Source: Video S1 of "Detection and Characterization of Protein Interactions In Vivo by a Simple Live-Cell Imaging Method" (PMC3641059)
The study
The authors develop PICT, a fluorescence microscopy assay for protein interactions in living budding yeast (Saccharomyces cerevisiae). Rapamycin makes an FRB-tagged bait protein bind an FKBP-tagged anchor, and a GFP-tagged prey is watched to test whether it associates with the bait.

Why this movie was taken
It applies the assay to the Ste5-Ste11-Ste50 complex of a MAPK cascade. The bait is Ste11-FRB, the prey is Ste50-GFP, and the anchor is Pil1-RFP-FKBP, a protein held at static sites on the plasma membrane. Assay strains carry tor1-1 and lack FPR1, making them rapamycin resistant. Rapamycin is added at time 0 (10 µM in the general methods). There is one greyscale panel, apparently the GFP channel, so brightness should report Ste50-GFP; the anchor and bait are not shown separately. The printed clock runs from 0 to 340 s over 35 frames, about 10 s apart. No scale bar is visible. The grey bars and the black area outside them are not part of the cell image.

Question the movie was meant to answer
Does the distribution of Ste50-GFP in the cells change after rapamycin is added, and if so, when and where?

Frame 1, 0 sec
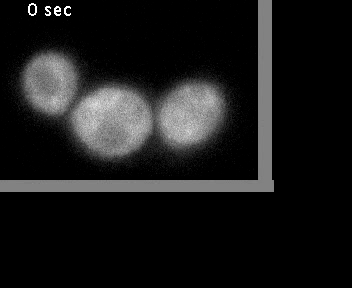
These three budding yeast cells carry Ste50-GFP, an adaptor that, from other work, binds the MAPKKK Ste11 through SAM-SAM domain contact and helps bring it to upstream activators at the plasma membrane. In the pheromone branch of the cascade, the scaffold Ste5 also holds Ste11 close to its downstream kinases.

The experiment adds an artificial route to the membrane. Pil1, a core component of eisosomes, forms immobile cortical patches, and its FKBP tag should capture Ste11-FRB once rapamycin bridges the two. Ste50-GFP has no tag for rapamycin to bind, so it should collect at those patches only if it travels with Ste11, directly or within a larger complex. Because tor1-1 and the loss of FPR1 make such strains rapamycin resistant, a shift is unlikely to be a response to TOR inhibition.

At time 0 Ste50 is still dispersed through the cytoplasm: its signal fills all three cells, with no bright rim or cortical spots. A rounded, dimmer region in the middle cell and another in the smaller neighbour are probably vacuoles that exclude the protein, though no organelle marker confirms this. This is the unrecruited baseline; a freely diffusing cytoplasmic pool should be able to reach the cortex within seconds.

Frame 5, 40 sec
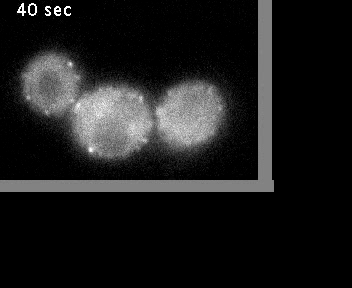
Ste50 has begun to gather at the cell cortex, as expected if Ste11 is being captured at Pil1 sites and carrying Ste50 with it. Through 20 s the protein stays essentially dispersed. By 30 s the first clear cortical spots appear in the smaller cell and the middle cell, and by 40 s they are brighter and more numerous, with fainter ones emerging in the third cell. Spots seen at 30 s remain in place at 40 s, which fits immobile eisosomes, although Pil1 is not shown here to confirm it. Slightly sharper focus may help reveal them.

Since diffusion across a yeast cell takes only seconds, the lag probably reflects rapamycin entering and bridging FKBP to FRB, plus the time needed for enough Ste50 to build up above the cytoplasmic background. Most Ste50 is still cytoplasmic, so recruitment is at an early stage. The spots support association with Ste11, but cannot tell direct binding from a link through a larger complex.

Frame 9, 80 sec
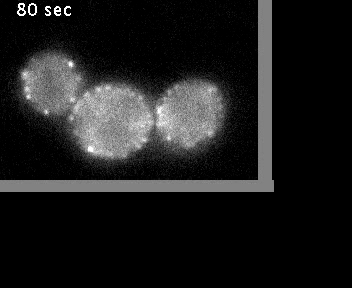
Ste50 keeps accumulating at the cortex in all three cells, as expected if rapamycin is loading more Ste11 onto Pil1 sites and Ste50 comes with it. Sites occupied early, such as the brightest ones in the smaller and middle cells, hold their positions and intensify, while additional sites become visible between them. The third cell starts a little later: its first distinct patches appear around 50 to 70 s, mainly on the side facing the middle cell, and then brighten at least as fast as the middle cell's. Its diffuse signal is no higher than the middle cell's, so background does not explain the later start; its edge is blurrier at first, so focus might.

By 80 to 90 s the diffuse signal makes up about a tenth less of each cell's total than at the start, and the vacuole-like regions stand out less. Each cell's displayed total does not fall while the picture grows grainier, so brightness has probably been corrected for bleaching. The dimming, paired with brightening fixed spots, therefore probably means that Ste50 is being drawn from the diffusing pool. Much of it remains cytoplasmic, so capture is still under way. Uneven spot brightness probably reflects differing anchor content per patch or position relative to the focal plane.

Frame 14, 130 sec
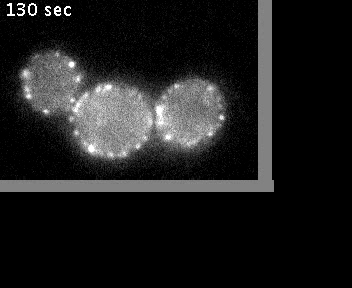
Ste50 is still loading onto the cortex, fastest in the third cell, whose cortical signal relative to its cytoplasm now exceeds the middle cell's. Its patches were mostly confined to the side facing the middle cell, but by 120 to 130 s distinct ones also mark its far side and upper edge. In the middle cell the patches along the lower cortex strengthen from about 110 s, one on the lower flank toward the smaller cell becomes visible at about 120 s, and the paired upper sites brighten. In the smaller cell most sites were already occupied, so the main changes are brightening of existing patches and a faint new one at the top.

Patches grow in place rather than sliding or merging, as expected if Ste11 and its bound Ste50 are captured from the cytoplasm by fixed Pil1 anchors. The third cell's large bright cluster is probably several closely packed eisosomes. The middle cell's cytoplasm still looks brightest, but as a share of each cell's own signal the diffuse pool has fallen by a similar 15 to 20% in all three, so the middle cell is not clearly resisting capture. The remainder could be Ste50 without captured Ste11, or reflect incomplete capture or limited anchor sites.

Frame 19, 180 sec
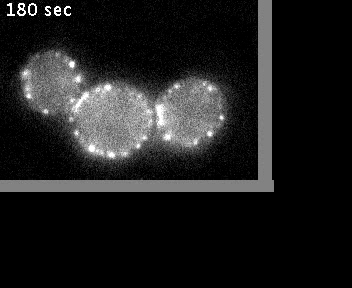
Ste50 recruitment is slowing in the two outer cells but continues in the middle cell at close to its earlier pace. The smaller cell's cortical signal relative to its cytoplasm is almost flat over these 50 s and it gains no clear new sites, so it has nearly stopped loading for now, while the third cell gains about a third as much as in the previous 50 s. In the middle cell, the row of patches facing the smaller cell fills into a nearly continuous streak by 170 to 180 s, a bottom patch brightens from about 140 s and stays bright, and spots on the lower flank toward the third cell strengthen from about 160 s. The third cell's large cluster becomes a more even band, and its lower far-side patches sharpen late.

The streaks probably represent neighbouring eisosomes too close to resolve as they load, rather than patches migrating together, since isolated spots keep their positions. Some spots flicker between frames, probably with focus. Diffuse Ste50 persists in every cell, so slower growth in the outer cells could mean that capturable Ste11-bound Ste50 is running down or that anchor sites are filling; this channel alone cannot distinguish them.

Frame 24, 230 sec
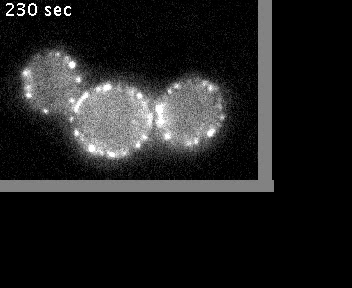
Ste50 loading continues slowly in all three cells, with similar small gains at each cortex relative to the cytoplasm. In the smaller cell a new weak patch emerges from about 190 s beside the brightest upper one, and the top patch strengthens, so its earlier pause was not yet a full plateau. In the middle cell, a faint upper patch on the side toward the third cell becomes distinct around 190 to 210 s and stays bright. The cortex facing the third cell then fills into a short streak by 220 to 230 s, and the gap beside the top patch closes.

Late loading at weak sites next to strong ones suggests that capturable Ste11-bound Ste50 is still present and that not every Pil1 site is full; sites with less anchor, or lying slightly out of focus, would be expected to become visible last. The brightest patches have reached the top of the display range, so further gain there cannot be seen.

In the third cell, one lower far-side patch broadens and strengthens from about 190 to 200 s, while a neighbouring spot dims from about 220 s, which could be focus or real loss.

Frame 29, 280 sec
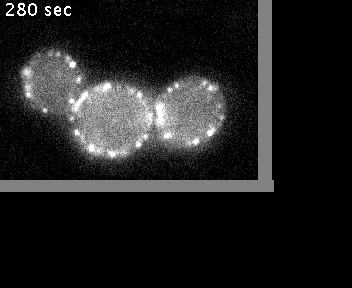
Ste50 recruitment has now nearly levelled off in all three cells. Between 230 and 280 s the established cortical patches keep their positions, and most keep roughly their brightness, with no clear new site. The middle cell's two streaks, toward the smaller cell and toward the third cell, persist without filling much further. The main local changes are a bottom patch in the third cell that stands out more from about 240 s, and the smaller cell's patch facing the middle cell, which brightens until about 270 s.

Weak patches that are still well within the display range level off too, so the plateau is not only the brightest patches reaching the display limit. A plateau with much diffuse Ste50 left suggests that the remainder is not readily captured. It may lack Ste11-FRB, or the accessible anchors may be occupied. Earlier fluctuation measurements in yeast cytosol found, beside a complex of one Ste50 with two Ste11, a second pool of large Ste50 oligomers without Ste11 (PMC2291563), which would be a natural uncaptured fraction, though this movie does not test it. The patches' persistence fits sustained association, although individual Ste50 molecules could still be exchanging.

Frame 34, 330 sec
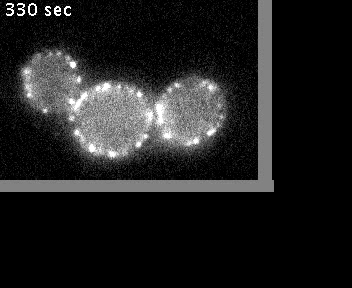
Ste50 distribution has settled: from 280 to 330 s, all three cells keep essentially the same cortical patches in the same places, with little sustained gain or loss. The third cell's bottom patch stays prominent apart from a brief dip around 320 s, and nearby spots along that edge come and go between frames, which fits focus or noise better than binding and release. A weak spot beside the middle cell's top patch is clearer by 330 s, at most a small late addition.

The plateau has now lasted about 100 s with diffuse Ste50 still present in every cell. That suggests capture has reached a balance, with bound Ste50 either staying put or being replaced as fast as it leaves. The study's companion photobleaching movie of the same pair favours mostly staying put: one bleached platform regained only about a quarter of its lost signal over roughly seven minutes while an unbleached neighbour stayed bright, although a small free pool would also limit recovery. Persistent recruitment after rapamycin supports Ste50 associating with Ste11 in living cells, though this movie shows no strain lacking the bait for comparison.

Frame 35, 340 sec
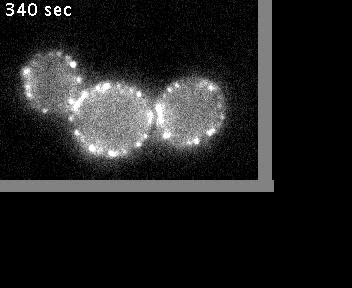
Ste50 stays where it was captured: between 330 and 340 s the cortical patches keep their positions in all three cells, including the middle cell's streak facing the smaller cell and the third cell's cluster facing the middle cell. Small brightness differences, such as the smaller cell's lower spot looking weaker, are no larger than earlier flicker, so neither new capture nor release is evident.

The movie therefore ends with Ste50 split between stable cortical sites and a diffuse pool, still strongest in the middle cell. Its redistribution began about 30 s after rapamycin, was fastest over the next minute or two, and levelled off by roughly 230 s. Fixed patches forming from a dispersed protein are what Ste11 tethered to Pil1 would produce if it carries Ste50 along. Whether that link is direct or runs through other complex members, and what keeps the remaining Ste50 cytoplasmic, cannot be settled from this channel.

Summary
Ste50-GFP has no rapamycin-binding tag, so it should reach the Pil1 anchors only by travelling with captured Ste11-FRB. At 0 s Ste50 was dispersed through the cytoplasm of all three cells, and it stayed essentially so through 20 s. Clear cortical spots appeared by 30 s in the smaller and middle cells, and multiplied and brightened by 80 s. The third cell started slightly later, with distinct patches from about 50 to 70 s that reached its far side by 120 to 130 s. By 180 s loading had slowed in the outer cells but not yet in the middle one, and neighbouring spots had filled into streaks. Weak late patches still emerged around 190 to 230 s, including in the smaller cell. Loading nearly levelled off by roughly 230 s, and the patches held their places to 340 s.

Patches grew in place while the diffuse pool fell by about a quarter as a share of each cell's signal, so Ste50 probably moved from a diffusing pool onto fixed anchors. The displayed brightness has probably been corrected for bleaching, since cell totals do not fall as the picture grows grainier. A diffuse pool remained in every cell, so capture was incomplete. Exchange cannot be read from this movie, but in the companion photobleaching movie one bleached platform regained only about a quarter of its lost signal in about seven minutes, suggesting that most bound Ste50 turns over slowly.

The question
Yes. Ste50-GFP shifts from a dispersed cytoplasmic distribution to fixed cortical patches in all three cells. The movie answers this clearly: compare 0 s (no patches), 30 to 40 s (first patches), 80 s (patches in all three cells), 180 s (prominent spots and streaks) and 280 to 340 s (stable pattern). The exact onset is less certain in the third cell, whose edge is less sharply focused at the start. The level of the plateau is also uncertain at the brightest patches, which reach the top of the display range, though weaker patches level off too.

The mechanism is only partly answered. The timing and fixed sites support association of Ste50 with Ste11, but Pil1 and Ste11 are not shown, no bait-free or vehicle control is included, and direct binding cannot be separated from linkage through other proteins.

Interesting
First, the most continuous Ste50 accumulations lie where cells face each other: the middle cell's streak toward the smaller cell and the third cell's band toward the middle cell. Eisosomes may be denser there. From other work they form only in growing buds and then stay immobile (PMC3285718), so the pattern could record division history. Confidence is low, because neighbouring blur adds light and only three cells are shown. Mapping Pil1-RFP in many touching and isolated cells would test this.

Second, all three cells lose a similar share of their diffuse pool, about a quarter, although the middle cell's cytoplasm looks brightest at the end. The common limit could be Ste50 that carries no Ste11: earlier measurements found over 60% of cytosolic Ste50 bound to Ste11 and a separate pool of Ste11-free Ste50 oligomers (PMC2291563). Limited anchors or untagged out-of-focus capture could do the same, and the cause is a guess. Measuring all three proteins per cell, and varying Ste11-FRB dose, would separate these limits.

Third, the dim, vacuole-like regions at 0 s are hard to see by 180 s; the middle cell's rises from about 0.7 to nearly 0.9 of the surrounding cytoplasm. Cytoplasmic depletion alone should dim both together, so light from Ste50 captured on the cortex above and below the vacuole, or a focus shift, is more likely; confidence is low. A vacuole marker with z-stacks, plus an untreated control, would decide.

